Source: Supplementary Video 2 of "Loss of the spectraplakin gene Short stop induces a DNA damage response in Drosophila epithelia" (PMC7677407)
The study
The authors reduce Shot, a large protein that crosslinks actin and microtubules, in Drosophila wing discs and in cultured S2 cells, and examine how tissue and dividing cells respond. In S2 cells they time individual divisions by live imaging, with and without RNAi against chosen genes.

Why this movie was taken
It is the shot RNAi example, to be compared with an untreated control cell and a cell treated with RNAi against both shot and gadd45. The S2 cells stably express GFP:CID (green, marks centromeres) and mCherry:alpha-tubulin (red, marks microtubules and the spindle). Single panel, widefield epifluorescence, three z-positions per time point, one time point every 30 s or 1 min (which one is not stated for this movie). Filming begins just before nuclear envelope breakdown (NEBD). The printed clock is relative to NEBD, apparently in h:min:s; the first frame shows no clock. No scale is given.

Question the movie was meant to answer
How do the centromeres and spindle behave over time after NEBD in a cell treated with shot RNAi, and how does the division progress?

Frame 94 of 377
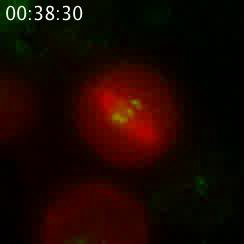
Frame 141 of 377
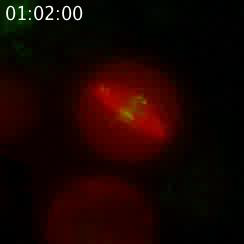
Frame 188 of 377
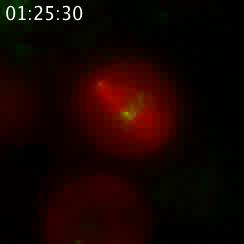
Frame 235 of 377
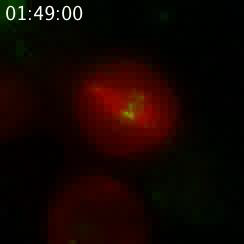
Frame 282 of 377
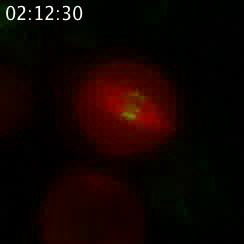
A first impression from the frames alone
Stable bipolar arrest for over 180 minutes, with neither anaphase nor slippage. Seen: both tubulin poles and a centromere band across the pole axis persist to the end, with no poleward split, no furrow and a round outline. The companion recordings separate centromeres at about 31 min (untreated) and about 39 min (shot plus gadd45 RNAi). The notable point is where it stalls: after bipolar assembly and near alignment, not at a gross spindle failure. Known: an active spindle checkpoint gives this picture. Inference: Shot loss, perhaps through Gadd45, either leaves a few faulty attachments or blocks anaphase onset more directly. Phototoxicity and cell-to-cell variation remain possible with one cell.

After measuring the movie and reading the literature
Three-hour metaphase arrest, with one possible straggler
One fly cell depleted of Shot builds a two-ended spindle and does not separate its chromosomes during three hours of filming, as its authors report, and a faint dot that could be a stray centromere drifts from the main group to near one spindle end and is seen there on and off for about two hours.

Cells separate their chromosomes only once all are properly attached to the spindle. What cannot be tested here is why this cell stops: there is no checkpoint marker, no DNA label and only one shot-only recording.

What is seen is clear. In this one cell (1 of 1), from 38.5 to 180 min after nuclear envelope breakdown, 0 of 284 frames show centromeres spreading towards the poles; the spread stays at 2.5-4.4 pixels and the cell stays round. The same measurement finds anaphase in 2 of 2 other movies, at about 32 min (control) and 40 min (shot+gadd45). The film has no repeated frames, though it bleaches strongly.

This is the authors' own result. Figure 6B shows this cell, and Figure 6D and the text report that 50% of shot RNAi cells arrest while controls never do. They also report that mad2 co-depletion prevents arrest (data not shown) and that gadd45 or ask1 co-depletion lowers it to 15% or 11%. Filming stopped at 3 h because of bleaching and possible light damage. So 'over 180 minutes' is simply the end of filming.

One detail is not in the figure panels. At 26-36 min a green dot moves out from the edge of the centromere group towards one pole (14-17, then 19, 22, 25, 28, 32 pixels). It is found near that pole in 149 of 275 frames against 7 of 275 at the other. It is unlikely to be red bleed-through: the same pole, as bright or brighter earlier, has no dot.

Several measurements limit this. The dot is missing from nearly half the frames and is lost after about 160 min while the arrest continues. At a loose threshold the empty pole scores 20 of 46 windows. The control scores 10 of 48 single frames on one side, and both dividing cells finish too soon to test persistence. Its rotation with the spindle is only suggestive, because the search region also rotates.

A checkpoint response to imperfect attachment is the best inference (about 75%), in line with the authors' mad2 result and the earlier Shot work they cite. That the dot is a centromere is about even; that it causes the arrest, about 30%. Polar chromosomes keeping Mad2 and BubR1 during a delay are already known in Drosophila cenp-meta mutants. The finding is therefore ordinary for this paper. What remains is a cheap check: score pole-side centromeres in the authors' other arrested and dividing shot RNAi recordings.

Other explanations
For the arrest. (1) Attachment faults in the plate or elsewhere, dot incidental: about 45%. For: more lagging/bridged anaphases after shot RNAi (40.2% vs 22.4%); arrest outlasts the visible dot. Against: cannot be resolved in this movie. (2) Direct Gadd45/Ask1 block without attachment fault: about 13%. For: co-depletion lowers arrest from 50% to 15% and 11%. Against: mad2 loss also prevents arrest, and segregation errors rise when arrest is suppressed. (3) Phototoxicity as sole cause: about 7%. For: strong bleaching, authors' own caution. Against: controls never arrested, though they were lit for less time. (4) Other, including an unusual cell: about 5%.

For the dot. (a) Pole-parked centromere: about 50%. For: continuous track out of the plate edge. (b) GFP aggregate, vesicle or GFP at the centrosome: about 45%. For: dim, single, intermittent, no sister pair resolved. Against: apparent origin in the centromere group. (c) Red bleed-through: about 5%. Against: before frame 74 the same pole was as bright or brighter in red with 0 of 7 windows above strength 3; the opposite pole and near-saturated poles of both other movies lack it.

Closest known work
PMC7677407 (source, opened in passages): reports and plots the same arrest and shows this same cell. Nothing about the arrest is new. Left over: one pole-side green dot in the example cell. Its reference 15 (earlier Shot mitosis paper) was not found by search and not opened; it may already show polar centromeres.
PMC4058087 (opened in passages), nearest for the dot: Drosophila cenp-meta mutants have SAC-dependent delay with Mad2/BubR1 on unaligned chromosomes at the poles. Same: polar chromosome with delay. Differs: another gene, neuroblasts, markers shown, and cells exit in about 15 min on average.
PMC9101661 (not opened, abstract only): review of polar chromosomes. PMC4956306 (not opened, abstract only): dynein LIC2 helps silence the checkpoint.

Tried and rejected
Duplicate frames: none. Late anaphase or slippage: none, 0 of 284 frames, with anaphase detected in 2 of 2 other movies. Bleed-through: not supported. Loose dot threshold: dropped, because the empty pole scored 20 of 46. Co-rotation as proof: downgraded, because the search box itself turns with the spindle (random-point r median 0.36). An earlier count of 152 of 284 frames was mine and mis-stated; the correct figure is 149 of 275 for frames 76-350. Sister stretch in the plate: not measurable through blur and block compression.

